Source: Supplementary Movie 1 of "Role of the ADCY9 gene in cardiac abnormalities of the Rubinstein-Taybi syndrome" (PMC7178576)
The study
The authors start from a newborn with Rubinstein-Taybi syndrome and a 16p13.3 microdeletion covering TRAP1, CREBBP and ADCY9. To test what ADCY9 does, they knock down adcy9 in zebrafish by injecting one-cell embryos with 4 ng of a splice-blocking morpholino (adcy9-e3i3-MO); controls receive 4 ng of a standard control morpholino.

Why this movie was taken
It is part of the basic description of the knockdown animals and accompanies still images taken at 3 days post-fertilization; the age in the movie itself is not stated, but is probably the same. Two live animals are shown side by side in ventral view: left, labelled control-MO; right, labelled adcy9-MO. The images appear to be ordinary transmitted light, with no fluorescent reporter, so colours do not report any molecule. No clock or scale bar is visible, and frame interval and playback speed are not given. Many frames are repeats (about 235 distinct of 642).

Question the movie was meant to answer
How do the heart region and the heartbeat compare between a control animal and an adcy9 knockdown animal?

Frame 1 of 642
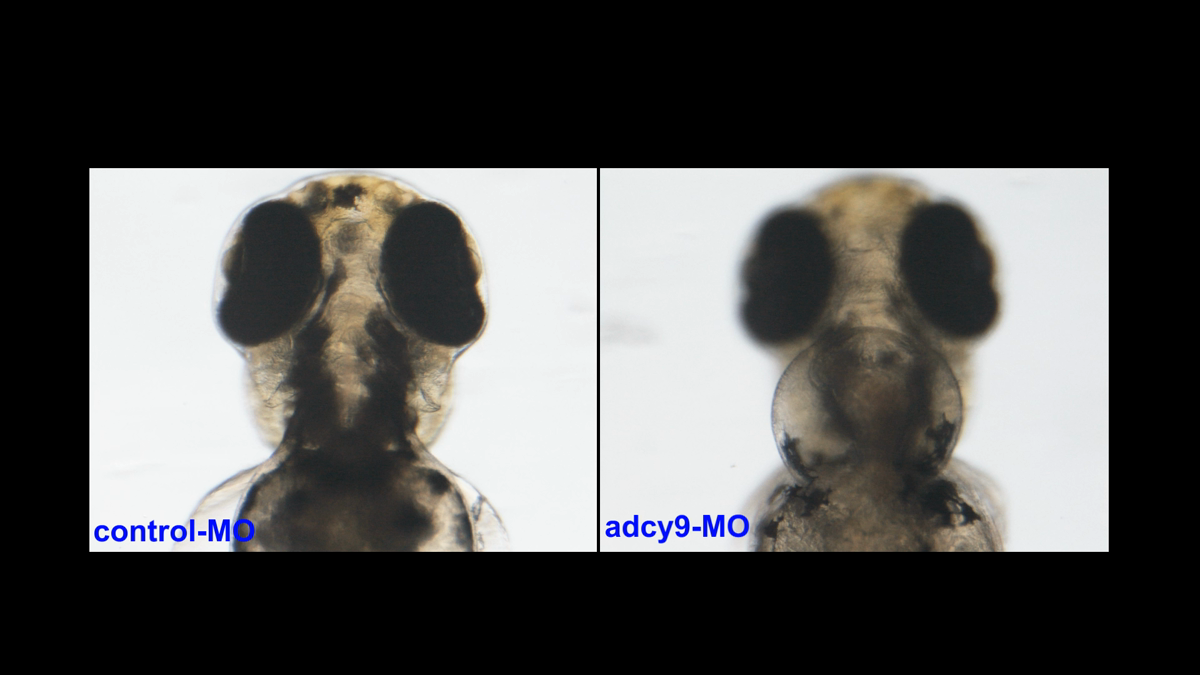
The system is the heart of two larval zebrafish, seen from below between the jaw and the yolk. Normally, pacemaker cells at the venous inflow start each beat. The atrium then contracts and fills the ventricle, which ejects blood toward the gills and head, while a thin pericardial space lets both chambers move. ADCY9 is a membrane adenylyl cyclase that makes cAMP; in heart muscle generally, cAMP tunes beat rate and calcium handling. Mammalian ADCY9 resists activation by G-protein-coupled receptors. Zebrafish have two copies, and the one that predominates outside the brain does respond to them in cultured cells (PMC13356687). Mice lacking ADCY9 have a modestly slow heartbeat (PMC5514062). The movie asks whether reducing adcy9 alters the heart region and its beating.

The control's heart lies compactly against the body, with no bulging pericardium, and is largely hidden by dark tissue, probably melanophore-rich, along the ventral midline. The adcy9 morphant has a severely swollen pericardium: clear fluid distends it into a balloon below the head, with pigment cells spread along its rear wall. The brownish mass inside is probably the blood-containing heart, possibly stretched toward the yolk, but its chambers cannot be identified securely. Fluid may have accumulated because pumping is weak, though faulty fluid balance or morpholino toxicity could also cause oedema, and the swelling itself can deform a heart. One frame cannot reveal rate or rhythm.

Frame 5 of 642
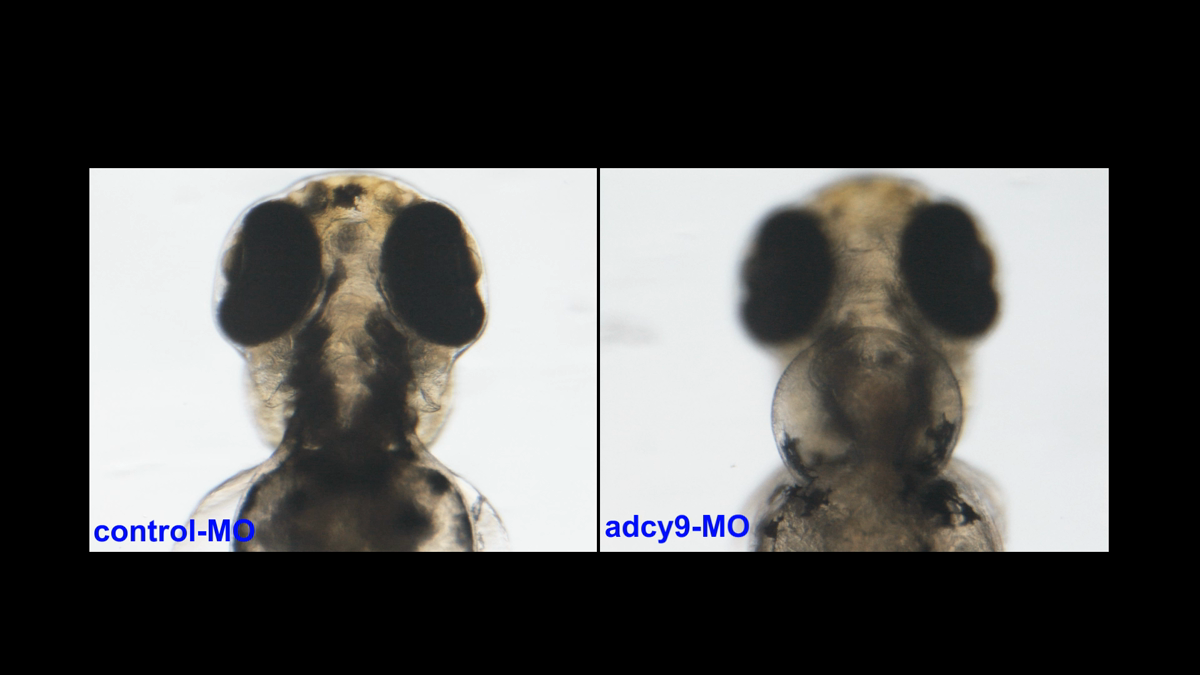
The control heart is probably partway through a beat. The pale midline tissue between the pigmented bands, just ahead of the yolk, changes its edges and brightness slightly, while the eyes, jaw and neighbouring pigment cells stay in place. Such a local change fits a chamber filling or emptying with blood and nudging the overlying tissue. The chamber walls are hidden, so I cannot tell whether this is atrium or ventricle, or contraction or relaxation.

The adcy9 morphant's heart cannot be judged over this interval, because its side of the movie repeats one identical image while the control's advances. The unchanged brownish mass and pericardial wall are therefore neither a pause nor a sign of slow or weak beating, and they say nothing about cAMP signalling. What the held image does show is the heart's posture: the mass is broad and brown toward the head and narrow where it meets the yolk.

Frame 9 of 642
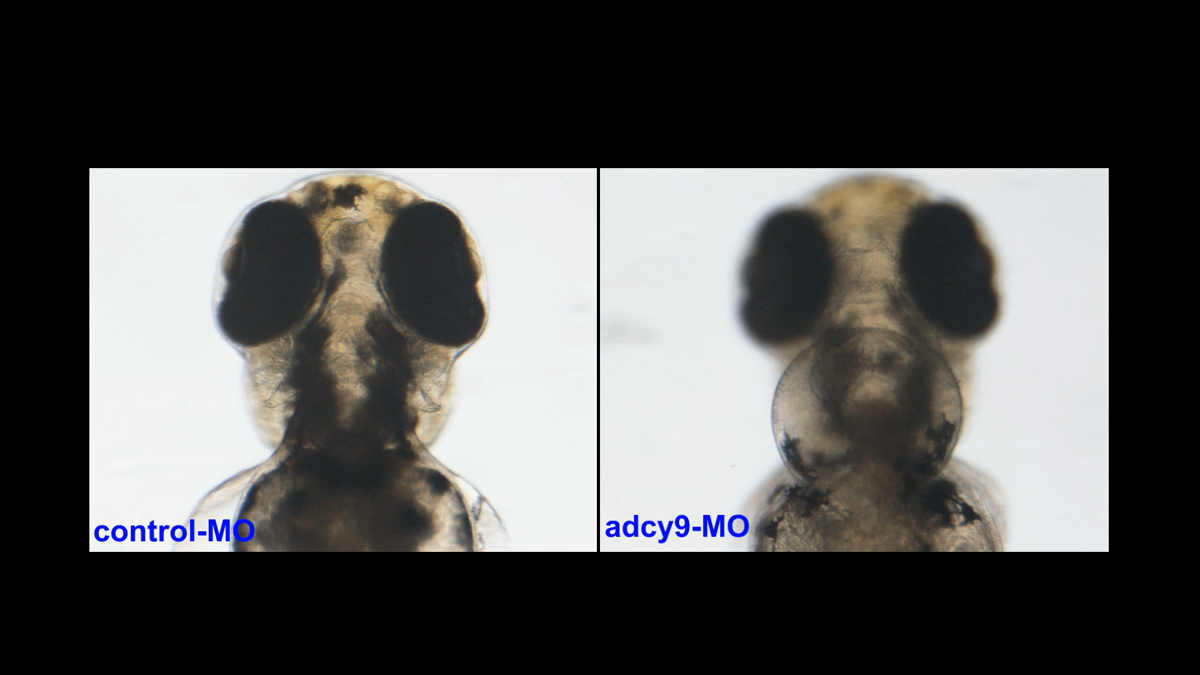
The adcy9 morphant's heart is beating. The front of the brownish mass inside the swollen pericardium has cleared to a pale, dome-shaped area, while the part next to the yolk, a narrow neck before, is now wide and dark. The pericardial wall and its pigment cells hold still, so the heart itself moved, not the whole animal. A chamber has probably just contracted and emptied its front part, so more light passes there, and blood or slack wall is already widening its yolk-side part. The contraction itself falls between two images. Since I cannot yet tell atrium from ventricle, the darker rear could be venous blood entering, blood pushed backward, or tissue bunching up.

A stopped heart is ruled out, and the muscle can still contract despite the oedema, but one change between two images gives neither rate, duration nor output. The control changes only subtly, partly because its heart is hidden.

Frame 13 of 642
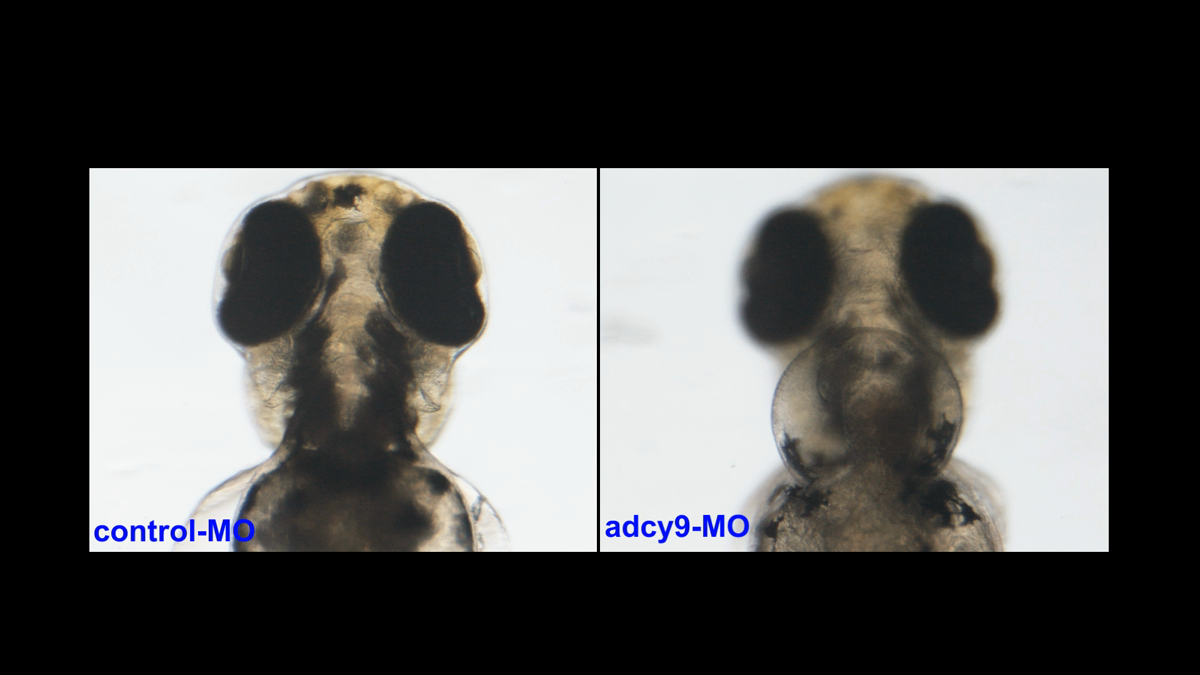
The morphant's heart is refilling, so its muscle is relaxing as well as contracting. The pale dome closes as brownish material spreads forward into it, consistent with a chamber refilling with blood or its wall springing back. Meanwhile the darkest part of the mass shifts to one flank, and the edge of the lobe on the other flank draws slightly inward. The pericardial wall and its pigment cells stay put. The opposite changes suggest two chambers alternating, with one probably emptying as the other fills, but overlapping tissue hides the direction of flow, so backflow remains possible.

The control's heart also moves: the pale midline strip ahead of the yolk lengthens backward, probably as a hidden chamber changes volume.

Each change arrives as a single step between two images, so the duration of filling and any rest cannot be read from it. Contraction survives the knockdown in this animal; rate and output are still unknown.

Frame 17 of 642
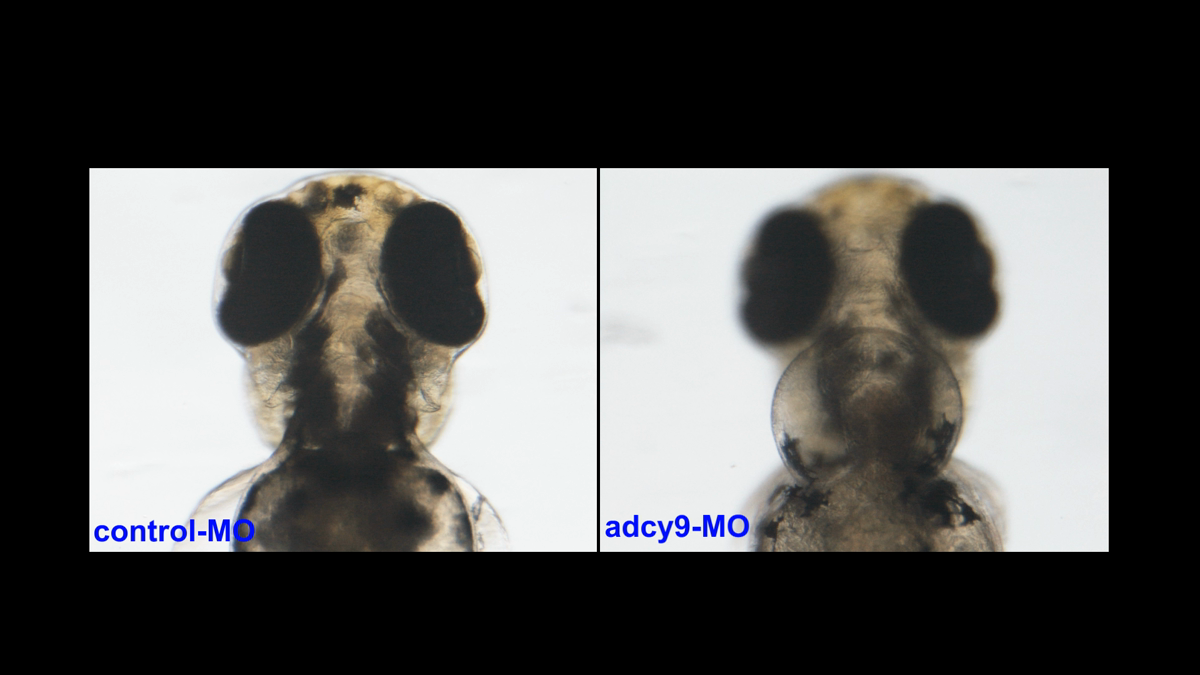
The morphant's heart is probably still refilling, continuing the relaxation seen last time. Brownish material now spreads more evenly across the mass and toward the flank that was paler, while the bright dome at the front shrinks to a thin arch. The inner curved border that stood out before is also harder to see. A relaxing chamber taking in blood would do this, because more blood absorbs more light and a stretched wall presses against its neighbour. Rotation of a looped heart within the fluid could look similar, so neither the filling chamber nor the direction of flow is settled. The pericardial wall and its pigment cells remain still.

The control's heart moves too: the pale midline strip ahead of the yolk changes from a narrow band to a tapering wedge, while the jaw and eyes stay fixed. A hidden chamber is probably changing volume against the dark tissue beside it. Both hearts are therefore active, but neither has shown a complete, countable cycle, so their rates cannot yet be compared.

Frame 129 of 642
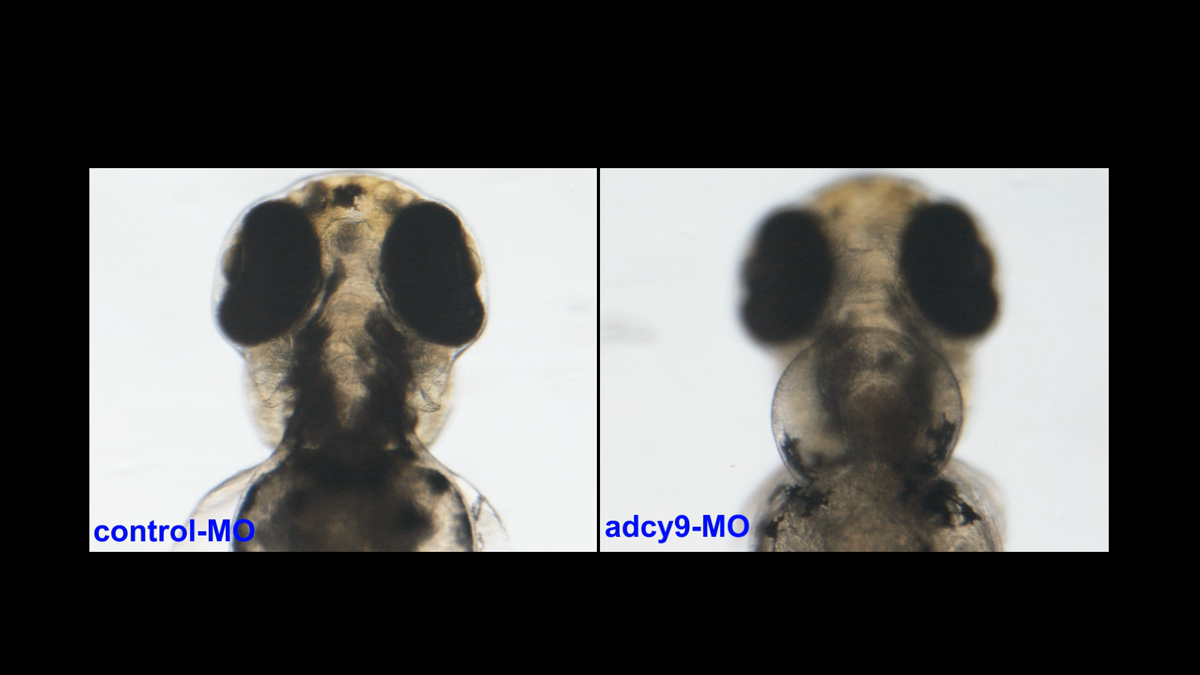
The morphant's heart completes a repeatable beat, and its two chambers can now be tentatively told apart. The brown central mass, continuous with the yolk-side inflow, is probably the blood-filled atrium. It pales and its edge folds inward abruptly, while the lobe on the animal's right flank swells and shows a thin outer wall, as a ventricle receiving blood would. The central mass then darkens again quickly and fills more gradually, while the lobe shrinks back. This order supports atrium-before-ventricle conduction and normal sidedness. At atrial contraction, brown colour also appears over the front of the yolk, possibly blood pushed back into the inflow, though displaced tissue could look similar.

Many beats on, the pericardium is just as distended, so this heart keeps cycling within stable oedema. The control's midline strip seems to change state more than once per morphant beat, hinting that the morphant beats more slowly. Repeated frames and the control's hidden chambers keep that provisional, and the signalling cause remains untested here.

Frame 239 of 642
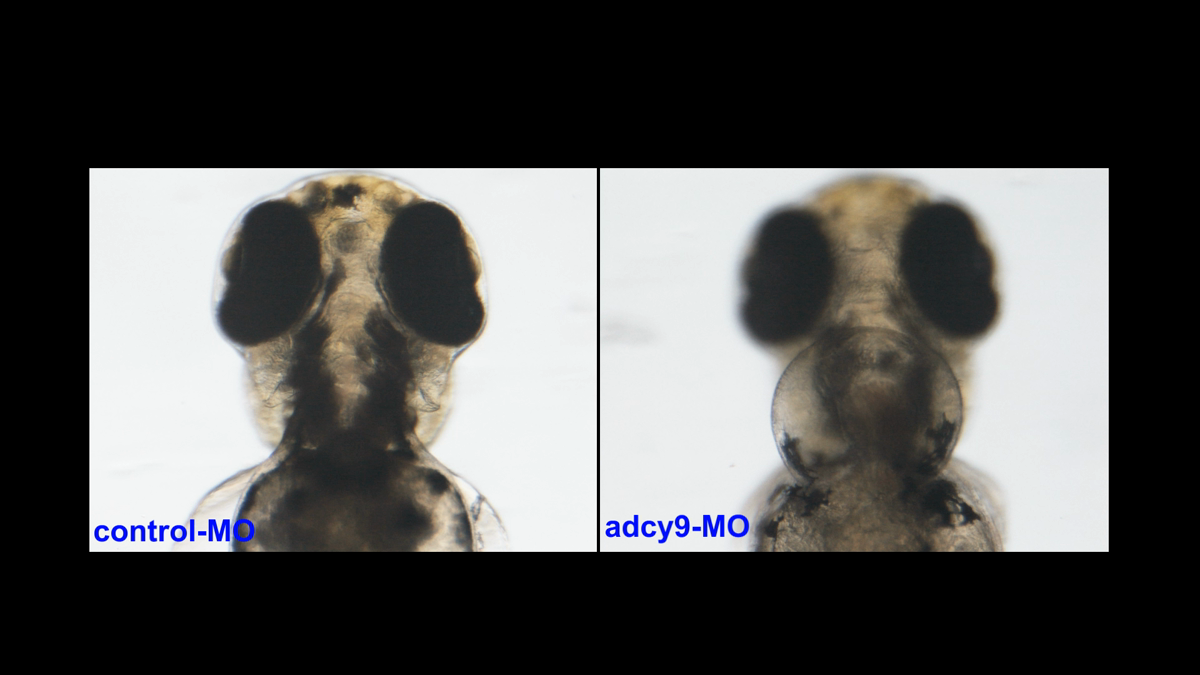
The morphant's heart keeps repeating the same beat, so its pacemaking and contraction are stable, although the pericardium remains just as distended. The probable atrium still pales within about one image step as the lobe on the animal's right swells. It then darkens and widens first next to the yolk, and its front rounds out more slowly. That fits brief muscle shortening followed by longer filling from the venous inflow. In the current frame the atrium is probably full, just before it contracts, so its difference from the last note reflects phase rather than lasting change.

The pericardial fluid stays clear while the chamber stays brown, so blood is probably still inside the heart and not leaking out through its wall. Brown colour over the front yolk returns with atrial emptying, making the movement reproducible, but backflow and displaced tissue remain indistinguishable.

The control stays compact, and its hidden heart can now be timed by the rhythmic change of its midline strip. Since the movie began, one control cycle has taken about 11.8 movie frames and one morphant beat about 15.8. If both sides play at the same speed, the morphant beats at about three quarters of the control's rate.

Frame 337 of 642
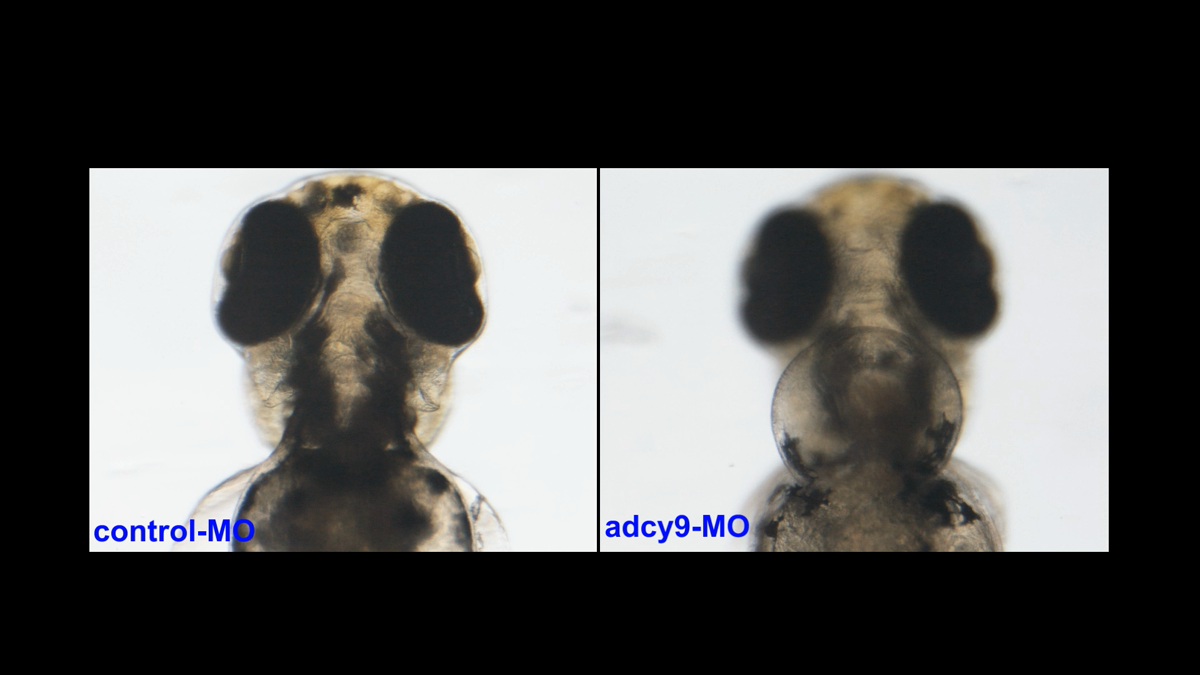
The morphant's heart is still beating in the same order and over a similar range of movement, with no sign of failure or recovery, although fluid still distends the pericardium to the same extent. The current frame probably catches the very start of atrial contraction. The front border, creased while the chamber filled, has become a smooth, slightly paler dome shifted headward, and the lobe on the animal's right has not yet swelled. Blood squeezed forward from the yolk-side part would stretch the front in this way, though tilting of the chamber could look similar.

In the preceding beat the atrium paled as that lobe enlarged, and it darkened again as the lobe shrank. Filling thus coincides with probable ventricular emptying, so ventricular contraction may help draw venous blood into the atrium. Blood leaking back through the atrioventricular valve would look similar, and individual blood cells cannot be followed here.

The control remains free of visible oedema, and its midline tissue keeps its faster rhythm, about 12 movie frames per cycle against 15 to 16 for the morphant. Its hidden chambers still allow no comparison of stroke size.

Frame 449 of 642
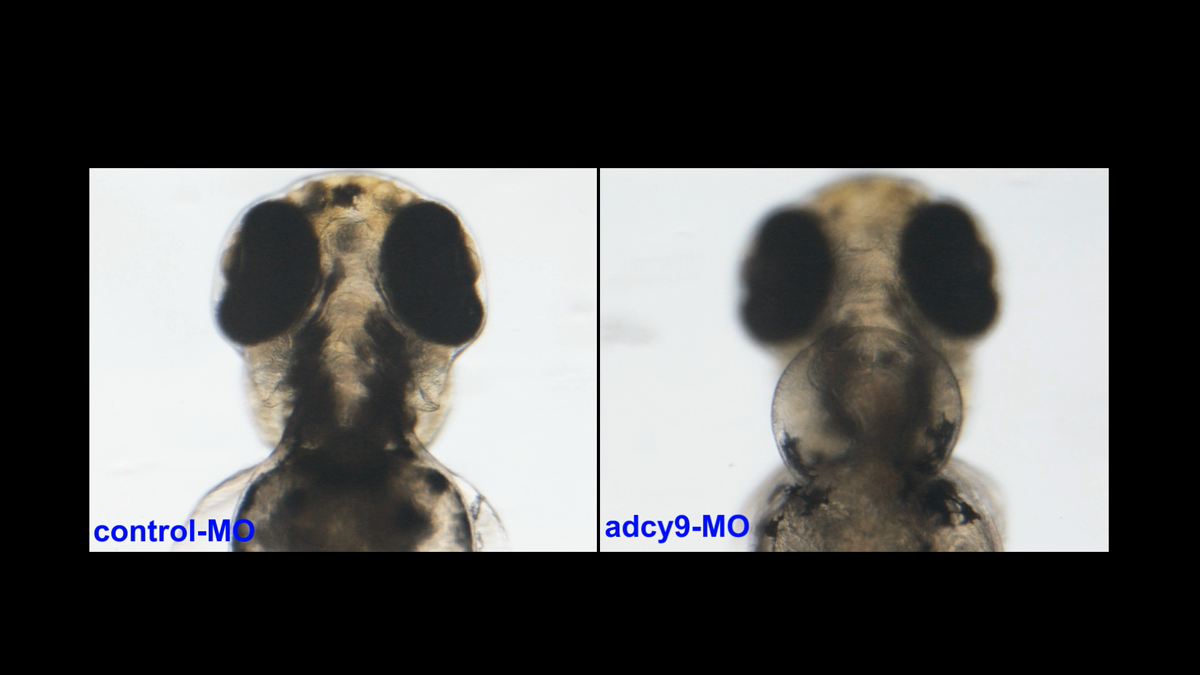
The morphant's heart is caught early in atrial contraction, probably a moment later in the beat than in the last note. The probable atrium is still brown and domed at its front, but its yolk-side half has narrowed and creased along the animal's right edge. The lobe on that flank already bulges with a distinct wall, as a ventricle receiving blood would. Brown colour also reappears over the front yolk, possibly blood pushed back. Because the front pales fully only later in the beat, shortening probably spreads from the inflow forward, fitting an inflow pacemaker, although tilting of the chamber could look similar.

The beat otherwise keeps its order: the front stays pale while the lobe is large, then darkens quickly behind a creased border. The oedema is unchanged, so conduction and contraction persist without visible decline. The control remains compact, and its midline strip still cycles faster, about every 12 movie frames against about 16 for the morphant, so the difference in rhythm is sustained.

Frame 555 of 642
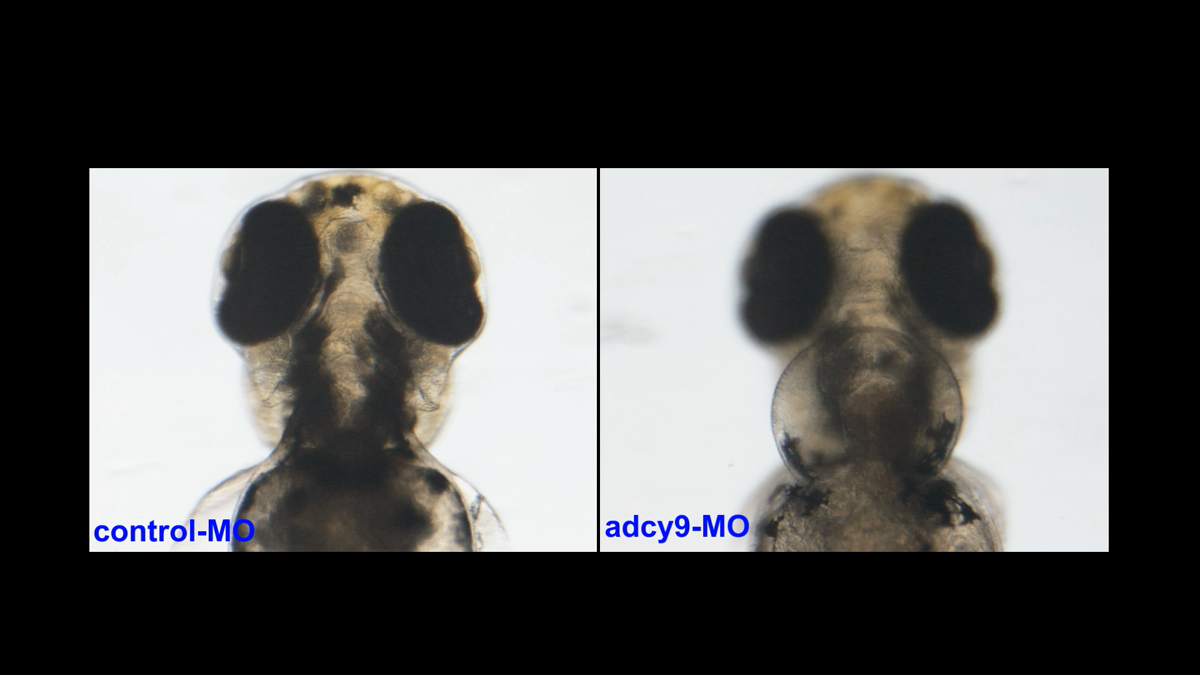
The morphant's heart is still beating in the same two-chamber order, and the current frame finds the probable atrium late in refilling. Its wall is broad and domed at the front, while the probable ventricle on the animal's right has drawn in. Contraction again comes abruptly: the atrium narrows at its yolk-side edge and pales as the ventricular lobe bulges, and brown colour returns over the front yolk.

Relaxation takes longer. The atrium darkens and widens first near the yolk, behind a creased pale front, and then its border advances headward as the lobe shrinks over several steps. This fits blood entering from the venous inflow, although the chamber swinging forward or valve leakage could contribute.

The oedema is unchanged, so the pericardial fluid is neither visibly worsening nor clearing, and it does not stop this heart cycling. The control remains compact with only subtle midline movement, which recurs about every 12 movie frames while the morphant takes about 16 per beat. The morphant's rhythm is therefore slower here too, but output cannot be judged in either animal.

